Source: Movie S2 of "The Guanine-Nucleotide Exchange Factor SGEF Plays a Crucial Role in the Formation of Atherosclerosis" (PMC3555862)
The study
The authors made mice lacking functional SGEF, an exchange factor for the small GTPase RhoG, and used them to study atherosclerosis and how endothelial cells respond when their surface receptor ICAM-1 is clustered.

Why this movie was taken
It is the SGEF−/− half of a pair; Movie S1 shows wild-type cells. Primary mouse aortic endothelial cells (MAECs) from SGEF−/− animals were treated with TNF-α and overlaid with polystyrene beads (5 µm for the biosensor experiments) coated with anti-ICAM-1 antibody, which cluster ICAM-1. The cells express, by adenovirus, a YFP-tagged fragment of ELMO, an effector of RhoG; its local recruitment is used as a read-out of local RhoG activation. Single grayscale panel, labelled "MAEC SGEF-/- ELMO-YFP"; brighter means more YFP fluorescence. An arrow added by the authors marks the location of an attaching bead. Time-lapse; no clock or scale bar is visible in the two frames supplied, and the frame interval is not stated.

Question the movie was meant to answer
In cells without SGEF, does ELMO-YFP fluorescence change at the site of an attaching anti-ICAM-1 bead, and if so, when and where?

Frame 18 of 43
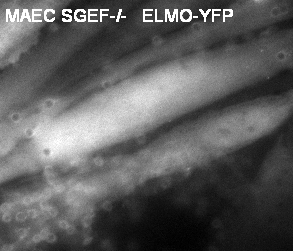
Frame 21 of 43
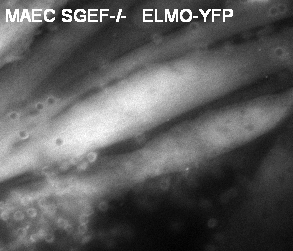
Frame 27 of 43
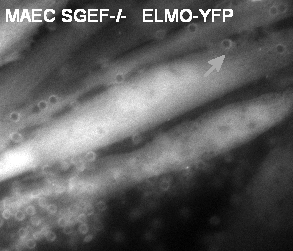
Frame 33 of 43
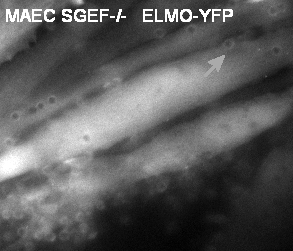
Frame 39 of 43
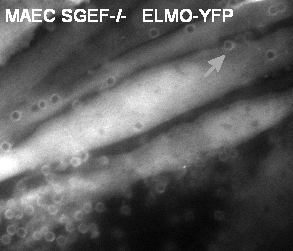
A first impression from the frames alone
A dark cleft opens along the brightest cell's margin and its end narrows. Seen: early on, bright cytoplasm spreads broadly under and around the margin beads. From about frame 16 a dark slit appears on this margin. Dark patches at frames 21-29 lengthen and join, so by frames 33-43 a continuous cleft runs to the cell's lower-left end, which is visibly narrower. A margin bead that stays in place nearby argues against field drift. Inference: the cell edge is drawing in sideways, or two overlapping cells are sliding apart. Established: endothelial cells can contract and open gaps after TNF-alpha treatment and ICAM-1 clustering. The notes say the cells did not round up or detach, but do not describe this slow local separation. It matters because it would be a mechanical response without bead-specific ELMO recruitment.

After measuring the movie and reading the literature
Two neighbouring vessel-lining cells gradually draw apart
In one pair of cells lacking SGEF, a dark line slowly opened as the bright cell's edge faded back from a dimmer neighbour; a gap between cells also widened in the one normal-cell movie, so the change cannot be tied to the missing gene or to the beads.

Untested first: there is no membrane or junction label, z-stack, bead-free field or control-antibody movie, so neither the cause nor a true gap can be established. What follows concerns one margin of one cell pair.

The dark line is real. In the first ten frames the bright cell's upper margin grades into a bright, bead-bearing area. A slit is measurable from frames 11-15, falls back and breaks into patches through frame 31, and is continuous over 60-68 px from frame 32. At three of three transects there is no minimum in frames 3-7 and a cleft 8-11 px wide at the end. Its brightness falls from about 0.7-0.8 of the cell core to 0.5 while the adjoining strip stays near 0.6. The cell end looks narrower by about 20 px, but part of the early width was an overlapping lobe.

Focus does not explain it: late frames must be blurred by 6-8 px to hide the slit, yet early frames are only about 15% less sharp. One measurement cuts the other way. The static lower margin also gains contrast, so some of the rise is field-wide; but its cleft was there from the start and widens by more than 1 px at only one of five positions. Frame 13 is defocused during the early change.

The first reader's fixed margin bead is wrong for the early period: it moved about 20 px over frames 12-21 and then stopped. The strip's tip advanced from about 48 to 74 px over frames 12-18 and then stalled. Most of the deepening came afterwards. So the sequence is lobe spreading, then withdrawal or thinning between lobe and cell. This partly supports the reader's inference of an edge drawing in, but does not separate contraction from a change in overlap. The slit stays at half of core brightness, so no open hole is shown.

Nothing links it to SGEF. In the one wild-type movie an existing gap between cells widens at four of four transects, partly in steps.

The paper measures only fluorescence around beads. Its Figure 6B stills of this field contain the line without comment. The nearest paper opened describes TNF-induced shape change, gaps and overlapping lamellipodia in human endothelium. What remains new is one unlabelled example in a knockout cell pair, an unremarked case of familiar behaviour. A VE-cadherin label with control-antibody beads in both genotypes would settle it.

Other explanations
1. Active contraction of the bright cell after TNF-alpha or ICAM-1 clustering: about 0.15. For: edge moves inward with the far side fixed, after the neighbour has stopped advancing; anti-ICAM-1 beads recruit the RhoA activators LARG and Ect2. Against: no rounding seen; cleft not centred on a bead; force untested.
2. Change only in cytoplasmic thickness or vertical overlap, edges still touching: about 0.2. For: cytosolic reporter; cleft not at background; step in the bright tail at x of about 38. Against: beads move too. Cannot be excluded without a z-stack.
3. Focus, dimming, saturation or drift as the whole cause: about 0.05. Against: blur test; divergent bead tracks; lower margin gains contrast but little width. For: that shared contrast gain, and the defocused frame 13.
4. Specific to SGEF loss: not testable with one movie per genotype; the wild-type gap widening speaks against it.

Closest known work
Nearest opened: PMC12454053 (passages): TNF-alpha causes elongation, intercellular gaps and overlapping lamellipodia in human endothelial cells. Same: stimulus and kind of event. Differs: human umbilical cells, VE-cadherin labels, transient gaps, no SGEF, no ICAM-1 beads in the passages read. Left as new: only one unlabelled example in SGEF-null mouse aortic cells under anti-ICAM-1 beads.
PMC7815704 (opened, passages): 1-5 µm junction lamellipodia overlap neighbours and retract, spontaneously or after stimuli.
PMC4737874 (opened, passages): anti-ICAM-1 beads recruit LARG and Ect2 to ICAM-1, linked to RhoA; there for confining pores at leukocytes.
PMC5700119 (opened, passages): review; ICAM-1 activates RhoA via LARG.
PMC5738342, PMC6119192 (not opened; abstracts): junction lamellipodia in endothelial rearrangement.
Eight searches found no paper on junction opening in SGEF-null endothelium.

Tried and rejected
Defocus as cause (blur test) and global drift (bead and region tracks): rejected as the whole cause. Saturation and dimming: rejected as the whole cause, but a field-wide contrast gain is shared by the lower margin. My earlier reading that lobe advance and edge withdrawal happen at the same time: rejected, they are sequential. Unreliable and unused: bright-speck tracking (correlations mostly 0.2-0.7), some region registrations, upper edges in frames 14-23 where the lobe is as bright as the cell. First cleft-length script crashed and was rewritten. First wild-type edge finder jumped between edges and was replaced by a half-level width.

